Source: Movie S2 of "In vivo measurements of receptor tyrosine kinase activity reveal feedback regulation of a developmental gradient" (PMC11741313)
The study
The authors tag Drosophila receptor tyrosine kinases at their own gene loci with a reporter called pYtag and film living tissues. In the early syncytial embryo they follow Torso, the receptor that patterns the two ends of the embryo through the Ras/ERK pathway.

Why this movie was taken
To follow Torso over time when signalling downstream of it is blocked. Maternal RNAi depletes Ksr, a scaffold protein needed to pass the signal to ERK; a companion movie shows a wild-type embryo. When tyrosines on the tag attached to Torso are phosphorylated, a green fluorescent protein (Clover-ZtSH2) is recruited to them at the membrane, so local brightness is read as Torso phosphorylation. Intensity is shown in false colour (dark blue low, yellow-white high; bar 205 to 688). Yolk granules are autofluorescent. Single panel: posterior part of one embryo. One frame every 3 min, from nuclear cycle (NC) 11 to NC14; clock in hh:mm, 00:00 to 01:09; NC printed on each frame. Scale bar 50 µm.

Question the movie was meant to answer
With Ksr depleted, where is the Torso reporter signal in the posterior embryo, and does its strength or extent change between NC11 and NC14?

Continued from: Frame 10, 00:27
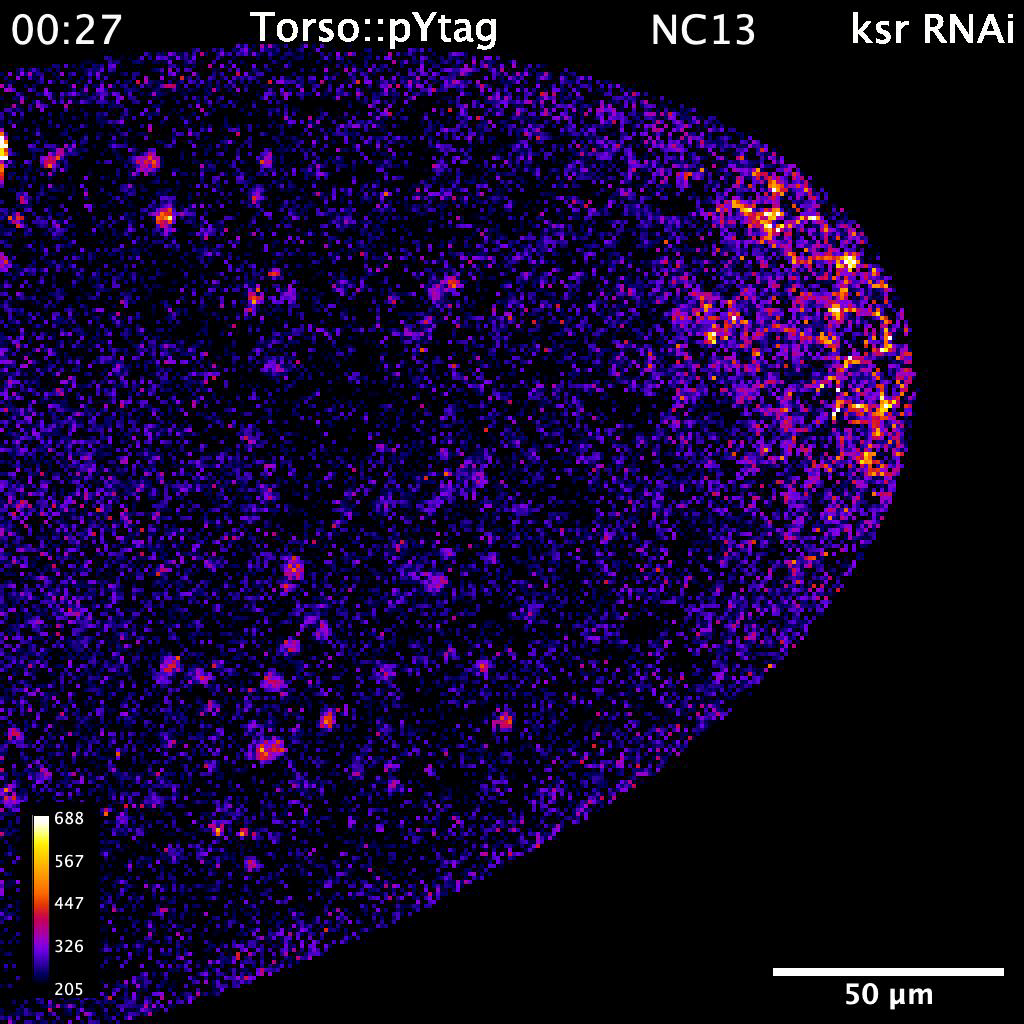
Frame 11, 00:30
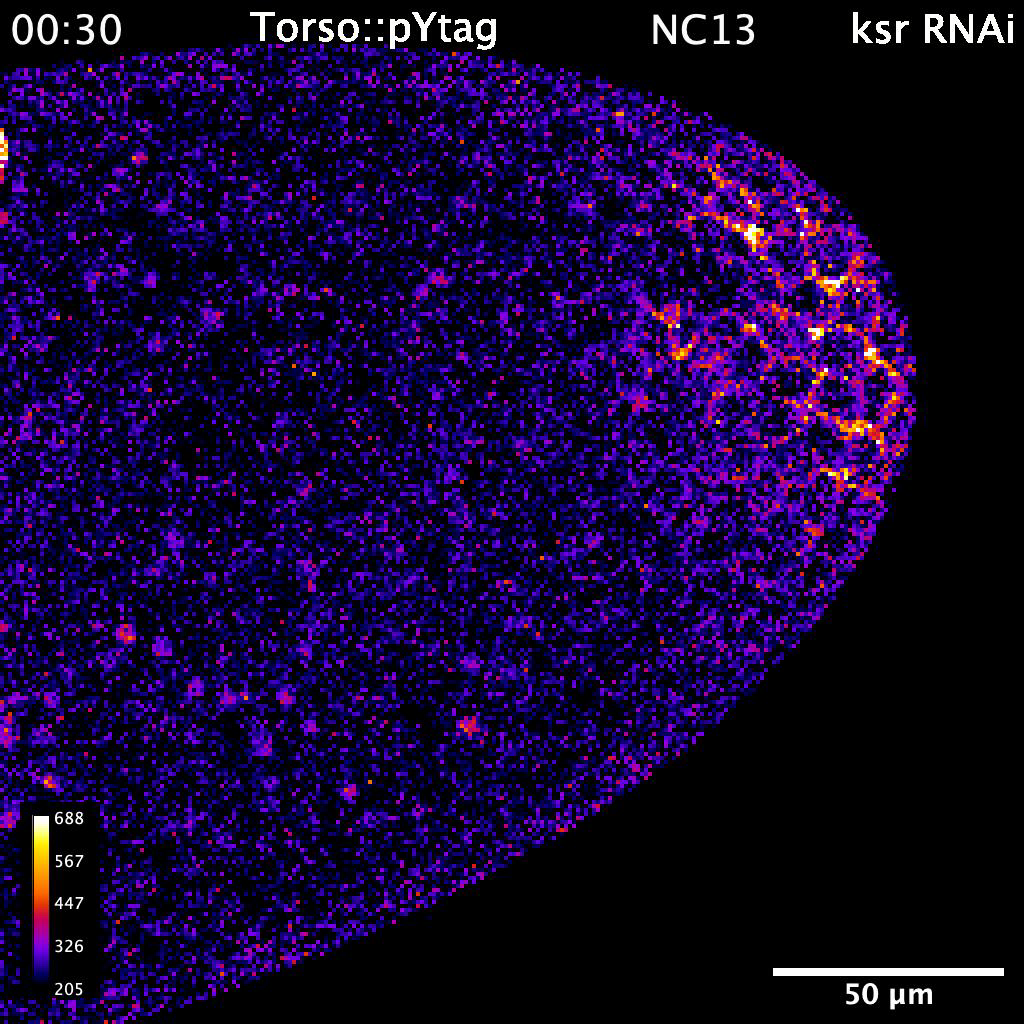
Phosphorylated Torso stays at the posterior pole as NC13 proceeds, while Clover-ZtSH2 condenses further into a mesh of thin lines meeting at bright nodes, with darker spaces between. As after entry into NC12, this fits reporter concentrating on remodelled membrane without more receptor activation. Compartments vary from about 9 to 14 µm, but their typical spacing, near 10 µm, is about half that of the NC12 rings. That supports the mesh outlining nuclear territories that have divided and become smaller.

If the bright nodes are correctly matched, the mesh has shifted about 5–7 µm inward, while the embryo's outline holds. Some yolk granules move about 3–8 µm away from the pole too, so streaming probably carries at least part of the mesh with it. The signal reaches slightly farther along one flank, but by an amount this shift could explain; true spread is not evident.

The deep patch moves about 8–9 µm away from the pole and sharpens into short lines, echoing 00:15. Moving and sharpening like the polar mesh favours membrane, though reporter-rich cytoplasm is not excluded.

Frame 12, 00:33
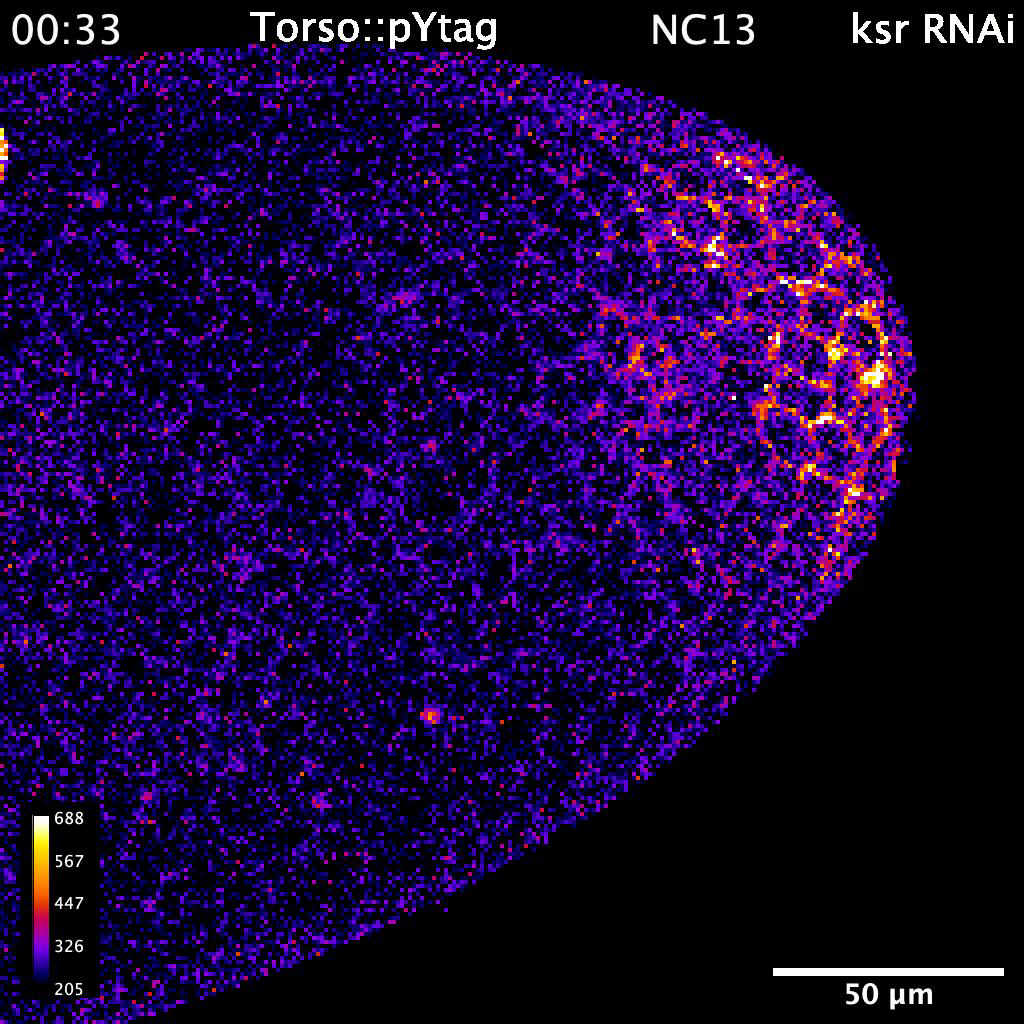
The polar membrane is becoming a more continuous network as NC13 proceeds, still carrying phosphorylated Torso. Clover-ZtSH2 lines now close into fuller rings, about 11 µm across at the pole tip, which favours sheets of membrane around nuclear territories over streaks of cytoplasm.

The section itself has changed. Most remaining yolk granules disappear, and a faint lattice of dark compartments extends well beyond the bright mesh. The plane therefore probably now lies in the yolk-free cortex and shows nuclear territories face-on, so mesh far inside the outline can still be surface membrane.

Matched nodes shift about 7–9 µm away from the pole, and nearby yolk granules move about 6–9 µm the same way while the outline holds. Cortex and interior therefore seem to move together; in other work nuclei shift collectively along the long axis after metaphase and anaphase begin (PMC3813724). This transport can explain much of the wider reach along the flanks.

Unlike at 00:30, grain between the lines brightens too, so concentration onto membrane alone no longer accounts for the gain. More Torso phosphorylation is possible, but more active cortex in the plane is likelier. The deep patch rides along about 8–10 µm and loosens into broken lines and haze.

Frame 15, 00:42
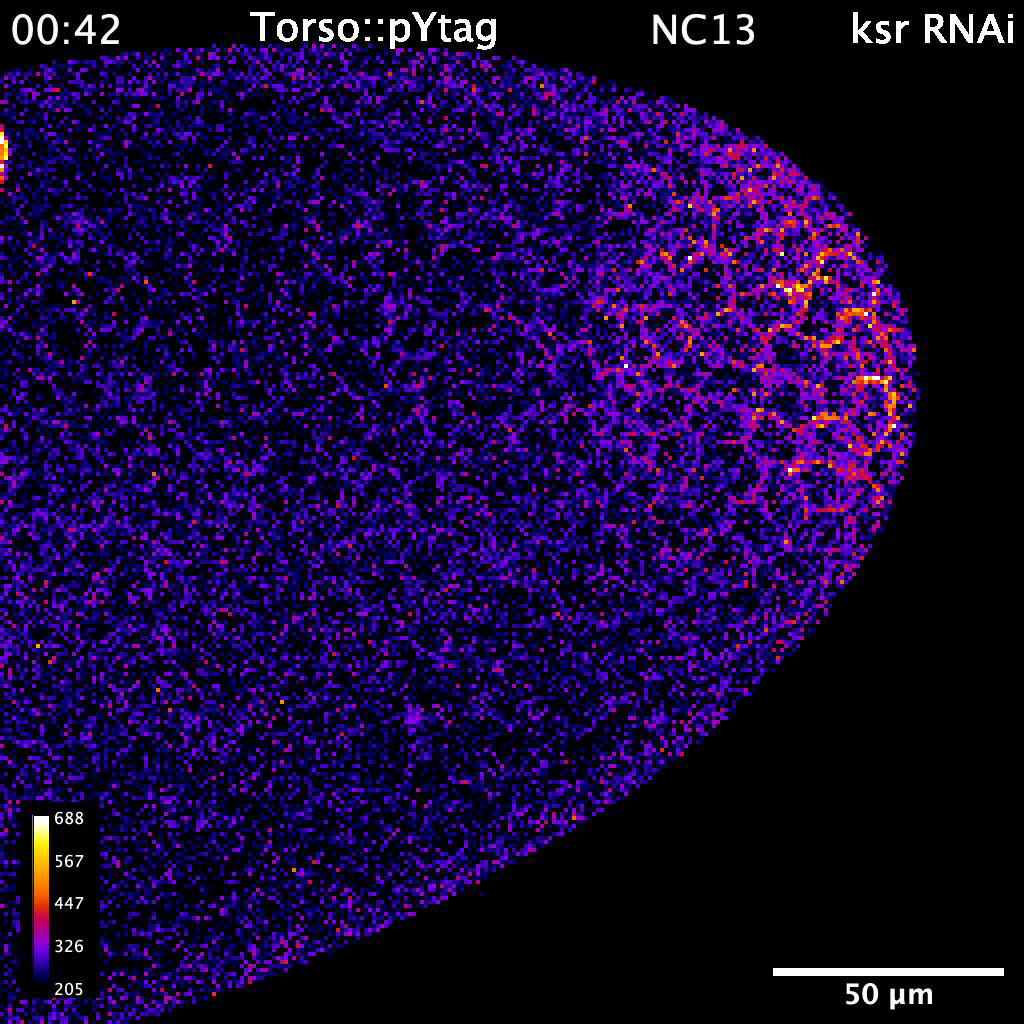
The membrane network carrying phosphorylated Torso persists through most of this NC13 interval, then weakens. Clover-ZtSH2 keeps its bright rings and nodes until 00:39, but by 00:42 the lines are thinner and more even, the polar nodes dimmer and the strong flank cluster largely faded. Rings about 9–12 µm across remain recognisable and the zone reaches no farther, so activity stays polar. The extra brightness at 00:33 is not sustained, arguing against steady amplification.

The dimming could reflect less Torso phosphorylation or membrane remodelling. Approach to mitosis alone is a poor explanation, because in other work furrows deepen toward metaphase and shorten only from anaphase (PMC4359736). The most traceable yolk granule also fades after 00:39, so tissue leaving the plane may contribute.

Matched nodes and this granule move about 2–4 µm away from the pole by 00:36, then nearly stall, so streaming wanes before the mesh dims and transport alone cannot explain the fading. The deep patch, now among the mesh's inner rings about 64 µm from the pole, also stays put and fades in the same step as the polar lines. That fits membrane of the same network better than reporter dispersing in cytoplasm.

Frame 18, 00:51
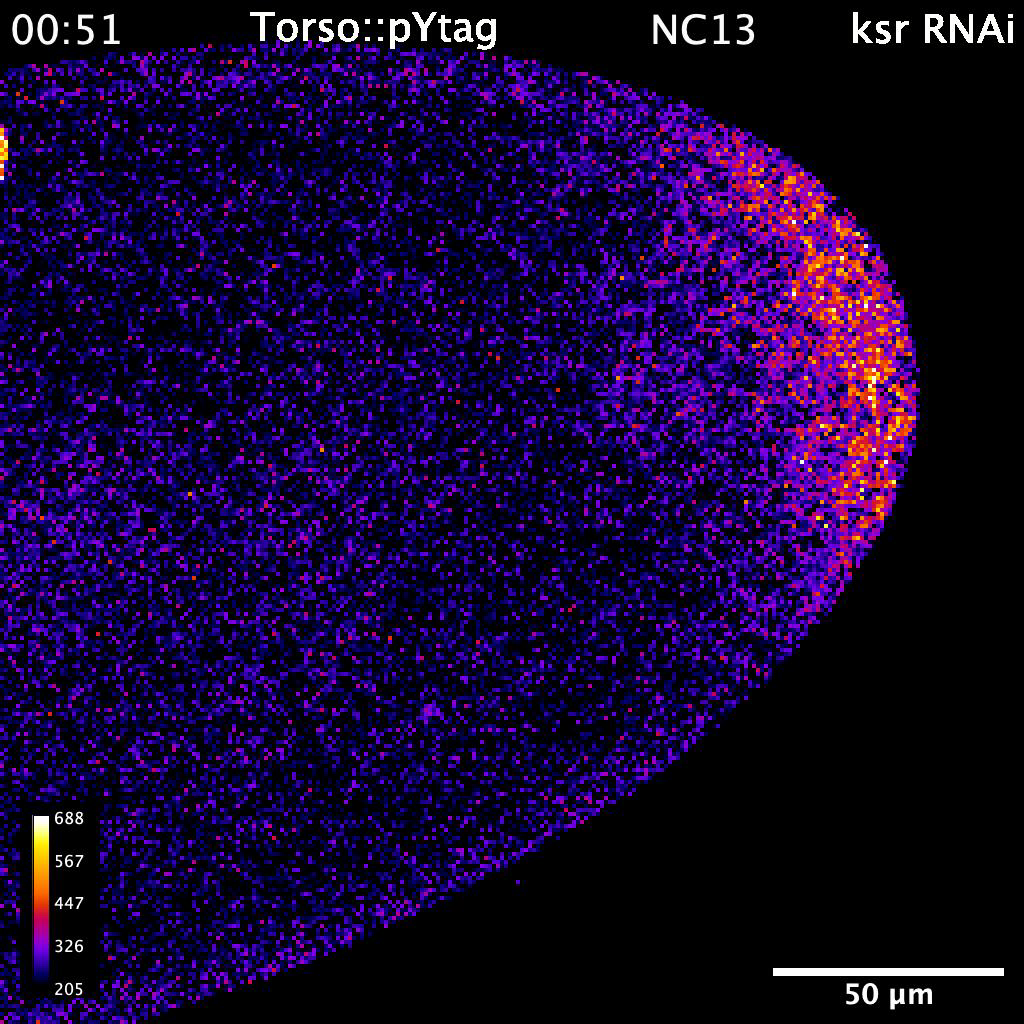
The membrane network at the posterior pole comes apart late in NC13, and Torso reporter then concentrates in a cap close beneath the surface. Clover-ZtSH2 still outlines compartments at 00:45, breaks into fragments at 00:48, when its peak brightness is the lowest so far, then brightens abruptly by 00:51 into a dense, grainy band roughly 20–25 µm deep. The line-to-grain change resembles late NC12. It fits furrows regressing as nuclei pass through anaphase, with membrane returning to caps, as described in other work (PMC4359736), although neither nuclei nor mitosis is labelled.

Inward, the mesh fades to haze, and a faint yolk granule moves about 4 µm toward the pole, mostly after 00:45. Poleward flow and membrane flattening could therefore pack reporter into the cap. The gain is broad, so a real rise in Torso phosphorylation is possible, but so are reporter-rich cytoplasm and a shift in the plane. The dimming I noted at 00:42 was therefore not lasting receptor shutdown. Strong signal follows more of the polar rim but remains posterior, with no spread to the lateral cortex.

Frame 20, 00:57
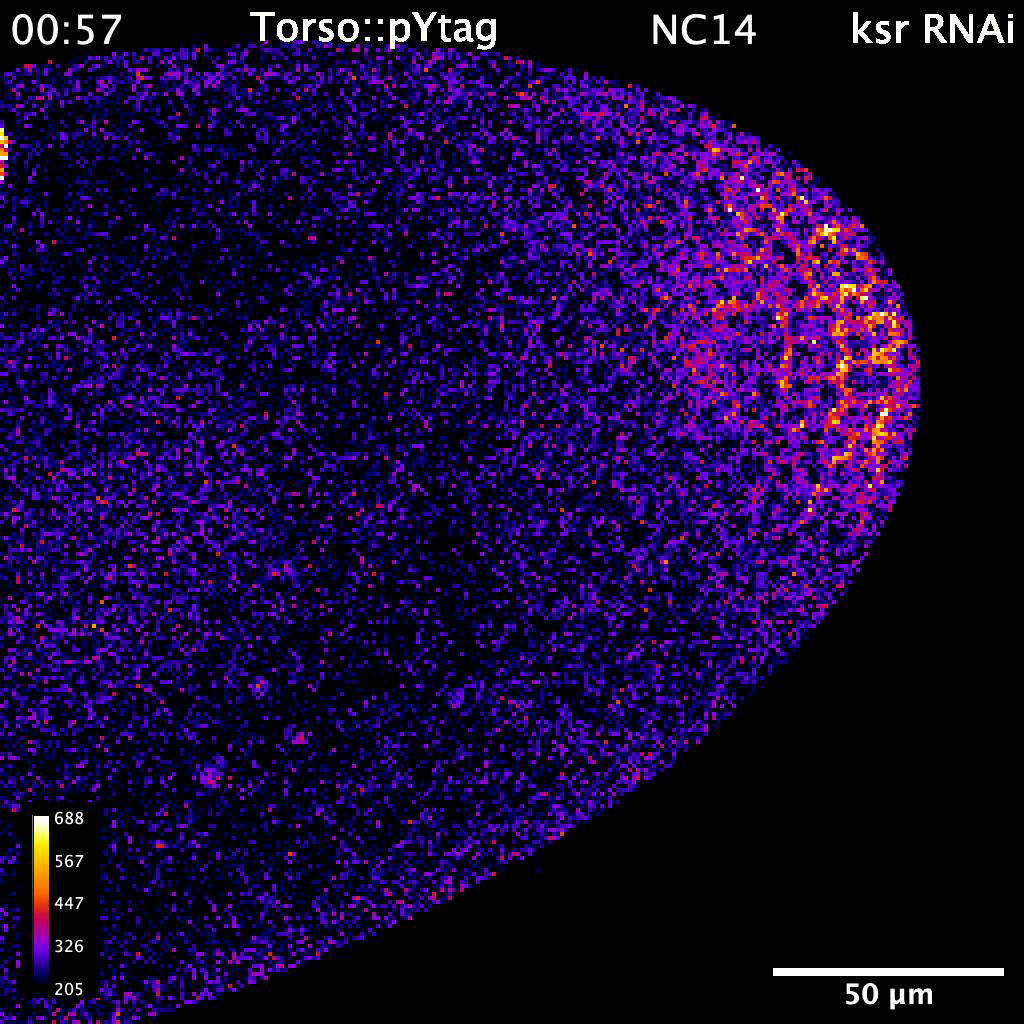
The embryo enters NC14 by rebuilding the polar membrane network, and Torso phosphorylation stays posterior. By 00:54 Clover-ZtSH2 gathers from the 00:51 grain into short bright lines, and by 00:57 these join into a thin mesh while the grain between them and along the rim fades. This third grain-to-line switch at a cycle's start supports repeated membrane remodelling. Peak brightness at 00:54 is not held, so the late-NC13 gain was probably mostly packing or a changed plane rather than sustained amplification without Ksr.

The mesh is now finer. Its commonest spacing is about 6–8 µm, with some wider gaps of 8–13 µm, against roughly 10–13 µm in NC13. That matches usual somatic NC14 territories of around 6–7 µm, so the reporter probably outlines somatic furrows after another division. Pole cells are unlikely to supply these outlines, because in other work they degrade Torso (PMC13390627).

If matched correctly, one yolk granule moves about 8–9 µm poleward by 00:54, then about 3 µm back, so streaming reverses as the mesh forms. Fainter haze reaches farther inward without clear lines, so it looks more like unbound reporter than spreading activation.

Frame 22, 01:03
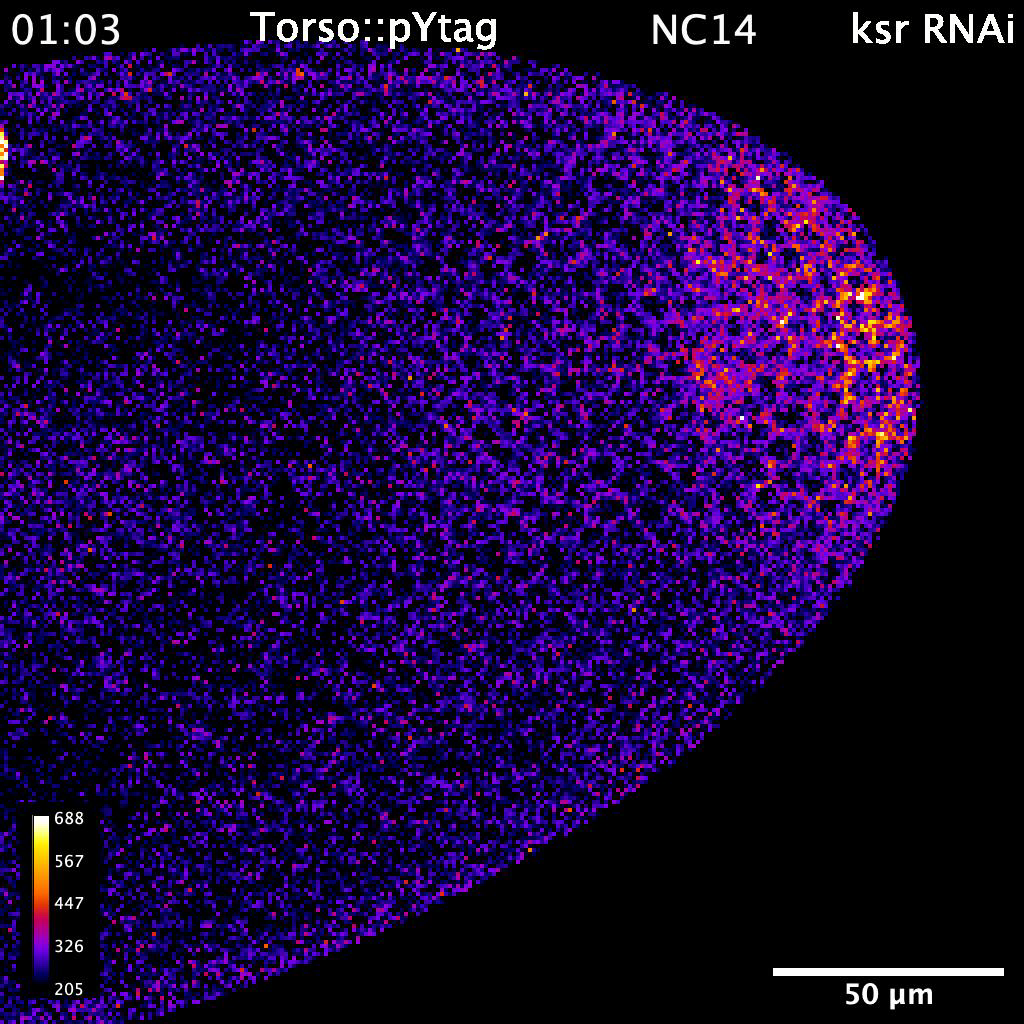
The embryo is probably building its NC14 cortical layer, while Torso phosphorylation stays confined to the posterior. Well beyond the bright cap, the faint haze resolves by 01:00 into a honeycomb of dark compartments roughly 5–7 µm across, which reaches farther inward by 01:03. That matches usual NC14 nuclear spacing, so unbound Clover-ZtSH2 probably fills cytoplasm around reporter-poor nuclei, perhaps with basal signal on nascent furrows. Faint yolk granules also disappear, mostly by 01:00, as expected if yolk-free cortex fills the plane. The lattice indicates that the plane grazes the cortex, which also helps explain why the active zone seems to reach so deep.

At the pole, the mesh keeps the same fine spacing as the outer honeycomb, but its brightest stretches shrink. A patch near the zone's inner edge fills in, yet that edge stays about 45–50 µm from the pole. Redistribution or a changed cortical section can explain these shifts; with Ksr depleted, activation neither spreads nor clearly strengthens.

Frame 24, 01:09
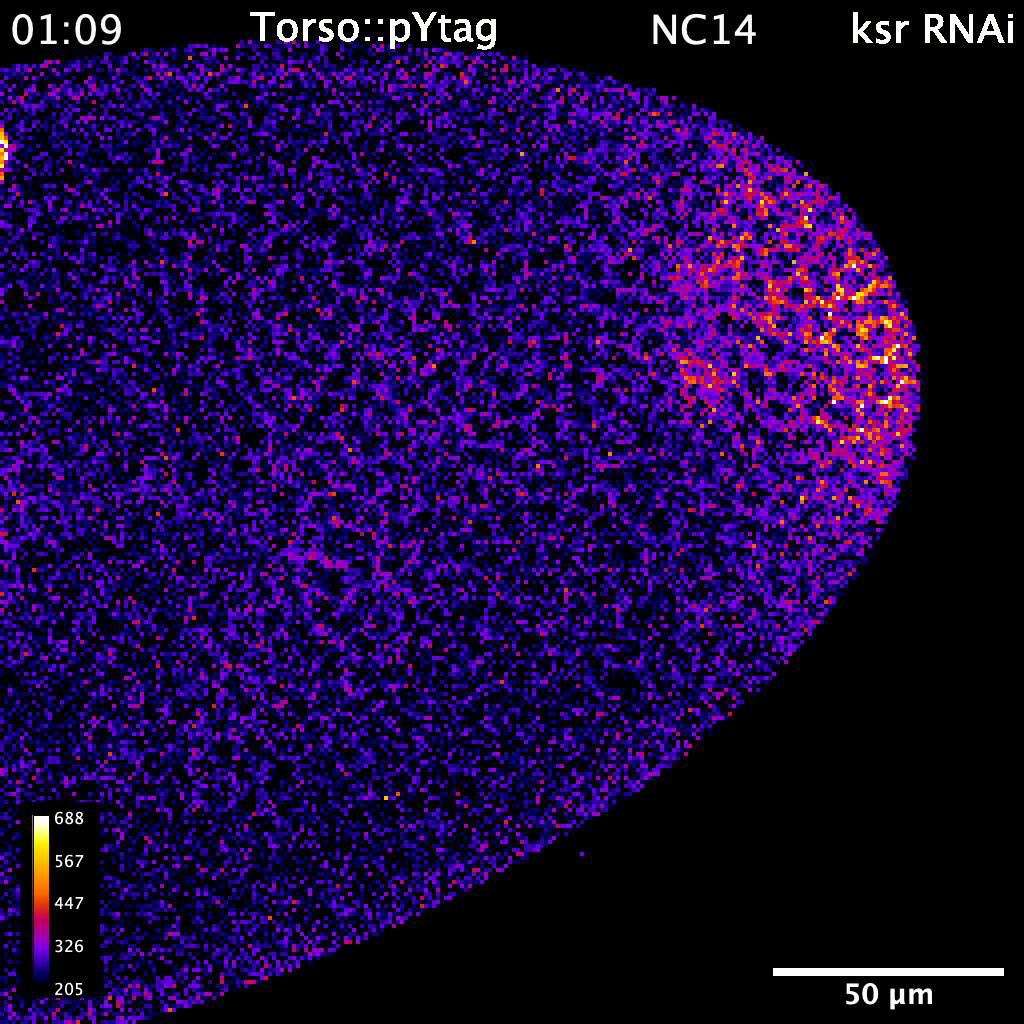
Torso phosphorylation stays posterior as NC14 proceeds, while the faint cortical honeycomb extends across the rest of the section. The darker interior begins to fill by 01:06 and is largely filled by 01:09, when dark compartments at NC14 nuclear spacing can be seen even more than 100 µm from the pole, with a weak streak about 130 µm away. Clover-ZtSH2 around them stays low, so this probably reflects unbound or basal reporter as the plane lies more fully in yolk-free cortex, rather than receptor activation spreading forward. A face-on lattice shows the nuclear territories but not how deep the furrows are, so I cannot follow cellularisation itself.

The polar mesh remains at the same fine spacing, with peak brightness about unchanged. A patch at the zone's inner edge moves about 3 µm away from the pole, suggesting cortical drift; the edge's similar small shift need not mean a wider active zone.

From NC11 to this point, reporter brightness and texture fluctuated with membrane remodelling, but the zone stayed posterior without sustained strengthening. Torso activation therefore seems to persist despite Ksr depletion; whether feedback alters its level requires the wild-type comparison.

